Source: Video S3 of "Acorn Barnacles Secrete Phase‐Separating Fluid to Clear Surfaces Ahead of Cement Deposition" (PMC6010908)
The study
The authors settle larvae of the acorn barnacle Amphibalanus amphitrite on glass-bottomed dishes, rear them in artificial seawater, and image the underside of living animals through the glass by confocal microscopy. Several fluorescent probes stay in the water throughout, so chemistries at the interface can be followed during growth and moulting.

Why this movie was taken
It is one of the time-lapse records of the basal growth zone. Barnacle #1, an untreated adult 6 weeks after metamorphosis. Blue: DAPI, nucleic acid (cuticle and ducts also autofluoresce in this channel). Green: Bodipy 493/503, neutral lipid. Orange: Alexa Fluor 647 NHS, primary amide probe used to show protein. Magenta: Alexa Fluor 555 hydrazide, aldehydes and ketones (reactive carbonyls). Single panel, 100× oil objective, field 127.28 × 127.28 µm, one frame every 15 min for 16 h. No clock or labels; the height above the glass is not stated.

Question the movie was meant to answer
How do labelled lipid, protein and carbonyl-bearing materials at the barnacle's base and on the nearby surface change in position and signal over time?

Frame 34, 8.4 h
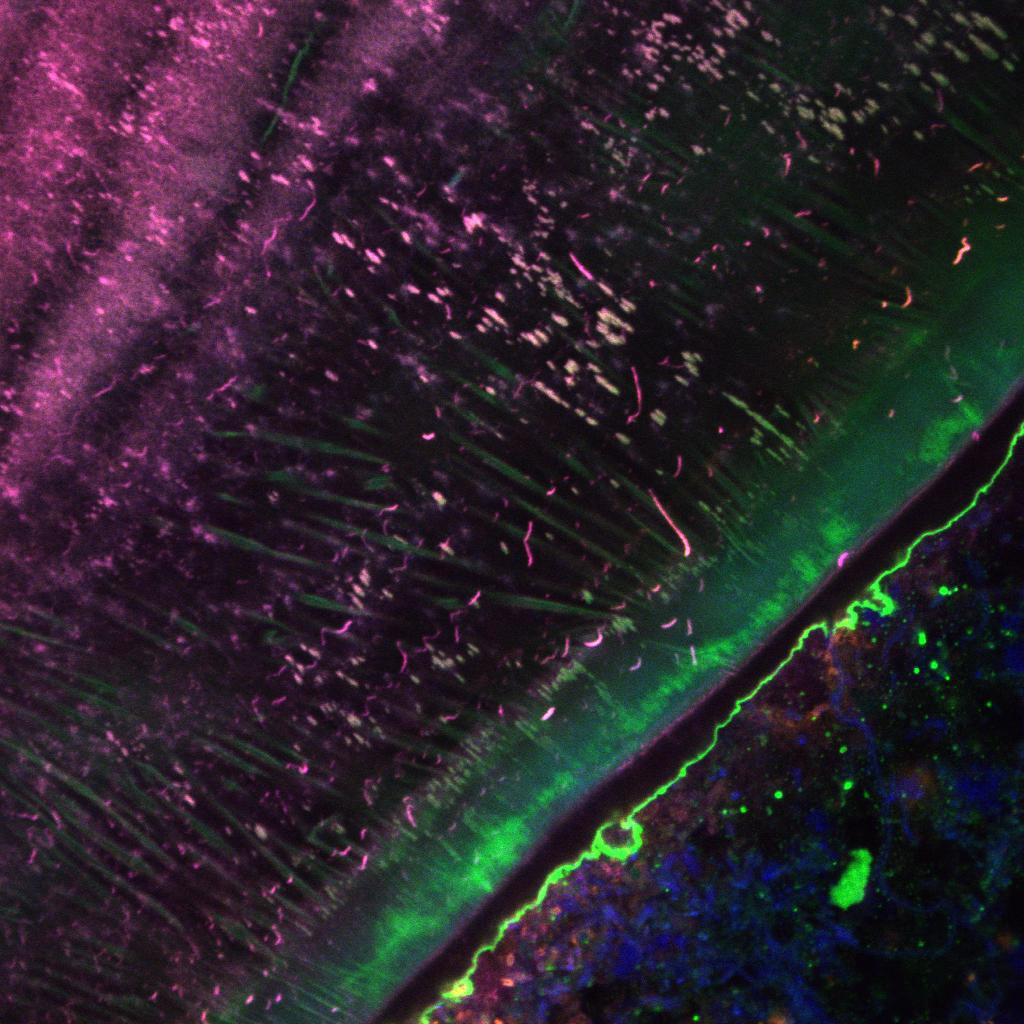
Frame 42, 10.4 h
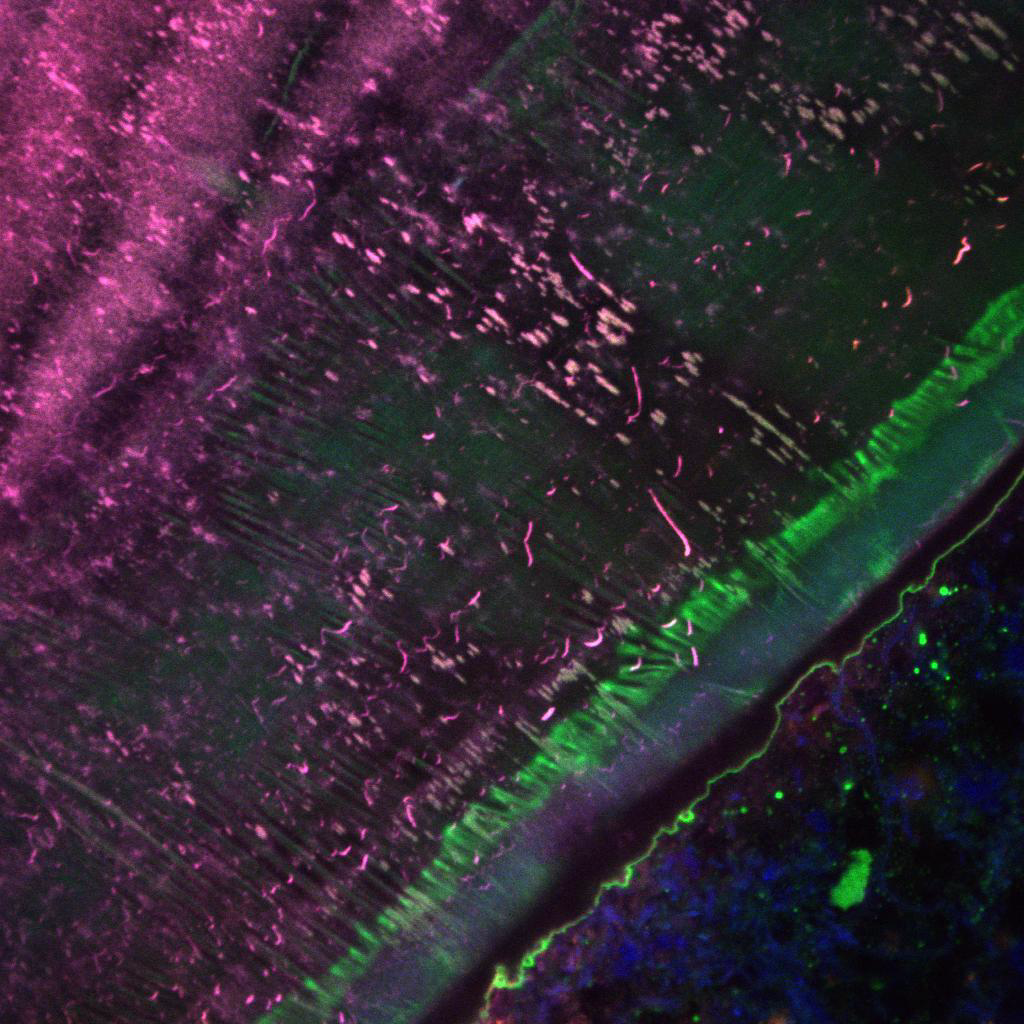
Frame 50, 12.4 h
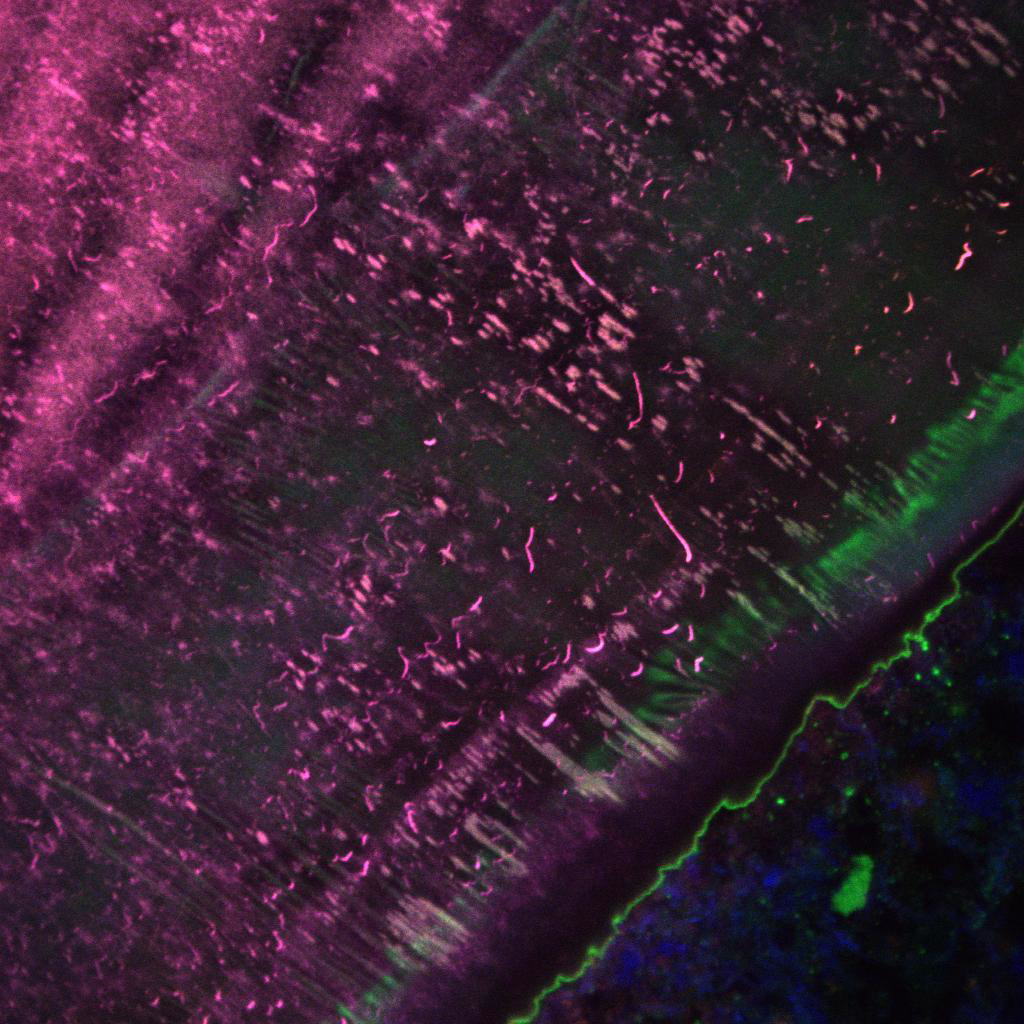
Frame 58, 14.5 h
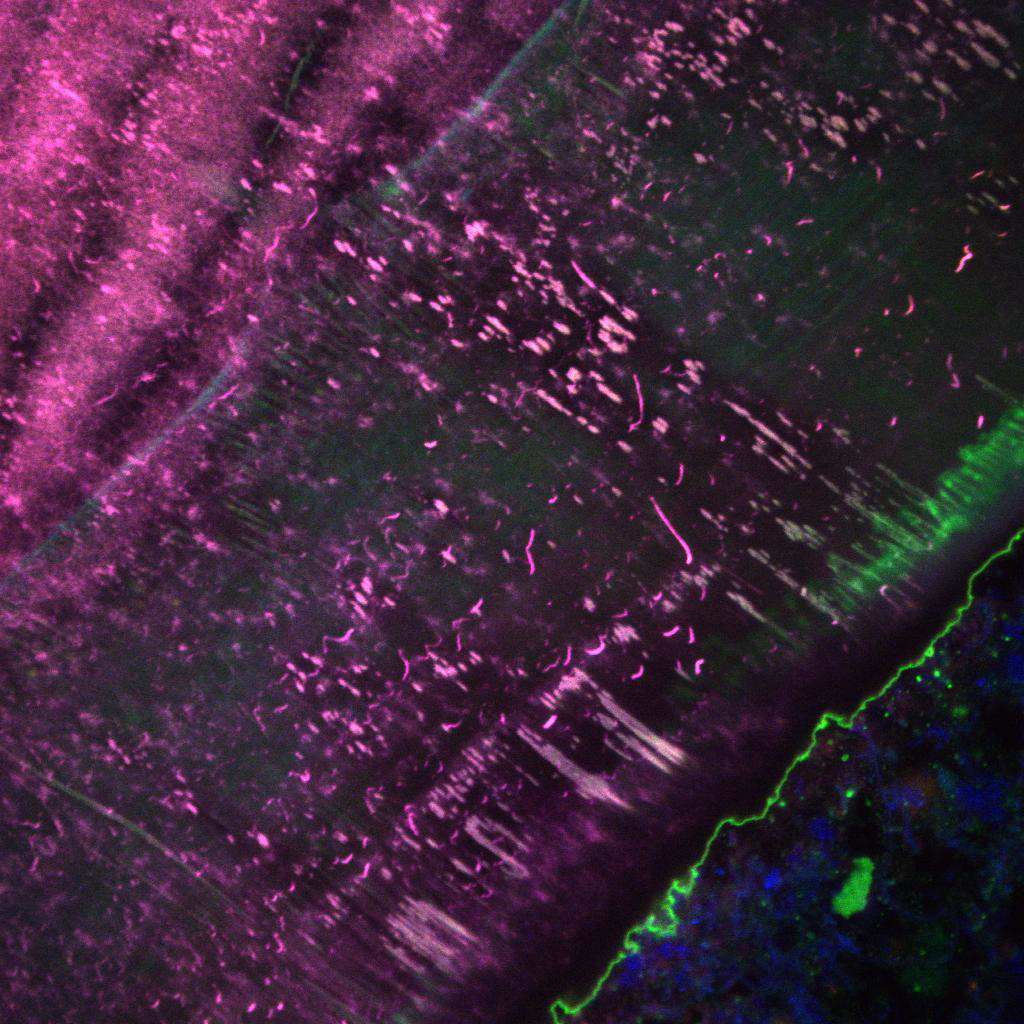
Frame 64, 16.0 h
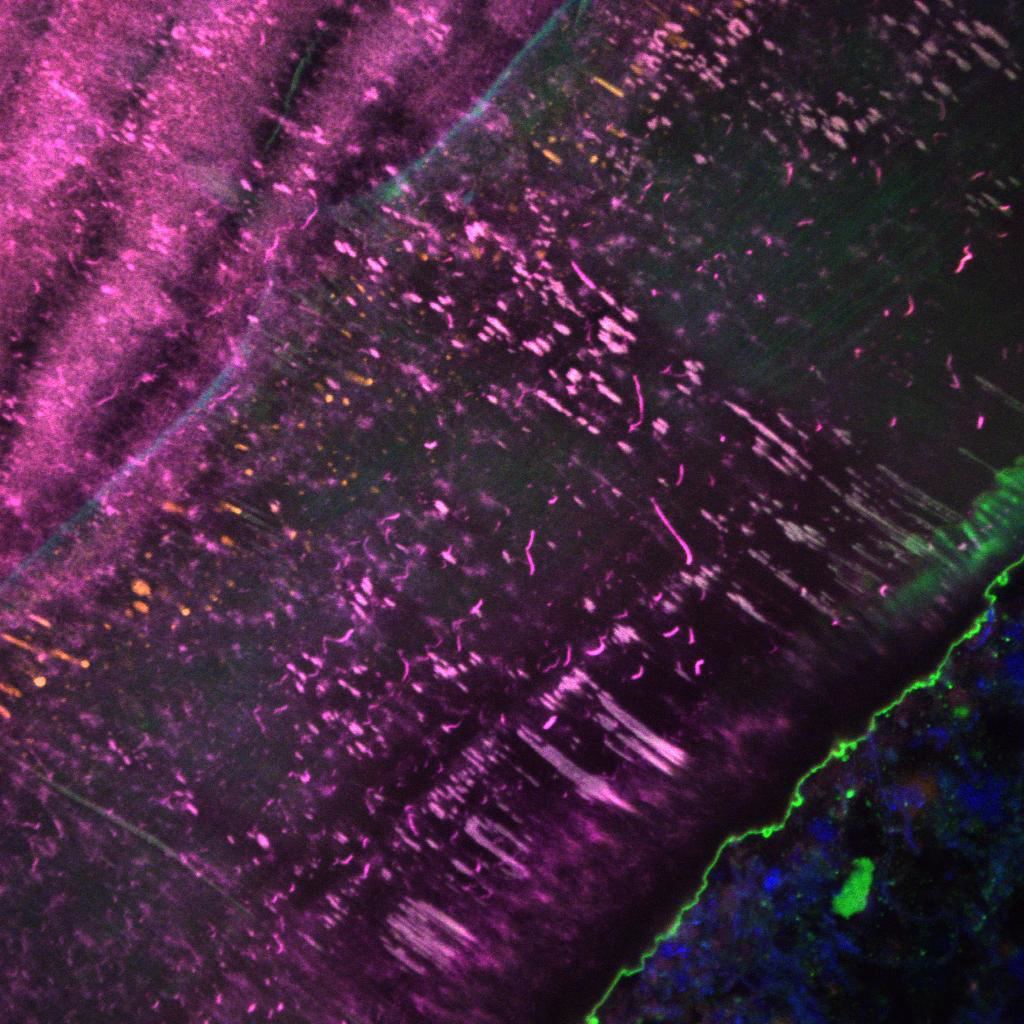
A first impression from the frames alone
NHS-strong, hydrazide-weak droplets appear late, far behind the growing edge. Seen: discrete droplets and short streaks labelled mainly by NHS appear from about 14.7 h and multiply to 16 h, on ground covered before recording began, while neighbouring hydrazide-positive bodies stay fixed. Inference: fresh protein, possibly cement, reaches the glass in a second step after the lipid front and pleats have passed. The low hydrazide signal could mean it has not yet been oxidised. Alternatively, older protein may have become accessible to the probe after cuticle lifted.

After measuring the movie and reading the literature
Barnacle lipid granules turn protein-positive after moulting
Small fatty granules under a barnacle's base take up a protein stain within about an hour some hours after moulting, and the late orange droplets in this movie are probably those granules, a step the authors already report.

The late orange droplets are real, and the source paper already shows them. Two links failed and come first: the droplets in this movie (S3) could not be matched one-to-one to granules in the higher plane, and a pooled test for lipid at their sites beforehand just missed significance. Their origin is therefore inferred from matching time, band and other movies.

What is seen: 66 bodies gain protein-probe colour between frames 57 and 64, against none in the preceding interval. Most begin at frames 59-60. Neighbouring carbonyl-labelled bodies stay sharp and nearly constant, so focus and gain do not explain it. The droplets shift about 0.25 um per axis toward the rim in an hour while neighbours do not follow, which counts against their being wholly fixed on the glass.

Video S1 shows the same animal and field higher up. A row of lipid-positive granules is there before the moult. Spots that were green just before the event were tracked forward: 21 of 47 turned orange, against 3 of 51 in the interval before. In a second animal, S2, it was 11 of 15 against 0 of 20; in a juvenile, S5, 136 of 215 against 19 of 201. Many tracked spots did not change; some look like cuticle texture, but they were not classified. S4 starts with orange granules present.

The best reading is that lipid granules made before the moult become protein-positive some hours after it, and that those near the glass smear as the base spreads (about 75% for these droplets). The first reader was right about a late, carbonyl-poor protein signal, but fresh deposits on the glass are less likely (about 15%).

Figure 2j,k at 15 h shows this row, and its caption says that protein accumulates in lipid granules that smear with growth. The text calls it the first possible cement secretion. Figures 1, 3 and 4 do not show the switch. Other papers opened give larval or proteomic context only.

The mechanism is untested. In S2, 11 objects over the radial duct, away from the main row, gain the label from the same frames, against 0 in the control. A burst of protein or sudden entry of the probe would both fit. Fresh dye is unlikely, since outside material in S1 does not jump at onset, but exchange times are not given. Whether the protein is cement needs antibodies; delivery and access need a second dye pulse.

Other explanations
1) New protein droplets laid directly on the glass (first reader): about 15% for S3. For: S3 alone looks like this, the pooled prior-green test failed and planes do not register. Against: same-frame switch of pre-existing granules above, faint green at some S3 sites, and drift. 2) Probe access or unmasking of protein already present: about 35%, as a mechanism inside the best explanation or rival 1. For: onset is clustered at frames 59-60 in S1 and S3, and in S2 11 objects over the radial duct also gain NHS (0 in control) starting at frame 39-40 like the rest. Against: no direct evidence; a second dye pulse is needed. 3) Daily dye exchange (Methods): about 7%. Exchange times are not given, so not excluded. Against: an outside orange cell in S1 does not jump (R 166, 167, 162 at frames 58-60; it then rises to 191 at frame 64), and S2 biofilm signal falls through the event. 4) Focus, gain, bleaching: under 3%. 5) Bleed-through of green: rejected, green was present for hours without orange.

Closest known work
PMC6010908 (source, opened): same field, same event, same reading as possible cement; lacks counts, timing and the access alternative. PMC6969031 (opened, passages): cyprid glands with lipid-rich and protein-rich vesicles giving a two-phase plaque; larval, not adult base. PMC8639568 (opened, passages): cyprid protein cross-linking; cites the source for the moult link; no granule switch. PMC11293433 (opened, passages): base-plate proteomics, cites the source; no granule switch in passages read. PMC4619306 (opened, passages): cement gene expression constant over the moult; no imaging. Burden 2012 known only through citations. Left as new: only the counts and the clustered timing.

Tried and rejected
A plain colour threshold on S3 mixed in hydrazide bodies (634 objects, no clear onset). In the unselected S1 set of 107 spots, onsets scattered from frame 55, and 38 sat at the first allowed frame, so it does not show synchrony; the forward test replaced it. Backward tracks before about frame 45 are unreliable; of the 14 brightest in S1, 12 clearly changed, 1 stayed green, 1 was weak. S1-S3 matching failed twice. Prior green in S3 missed significance. Later hydrazide rise on granules: hinted in a few near-saturated S1 granules, absent in the larger set, not claimed. S3 biofilm NHS was at floor and uninformative. First outside-cell box missed its target and was corrected. First forward-tracking script returned nothing and was rerun.

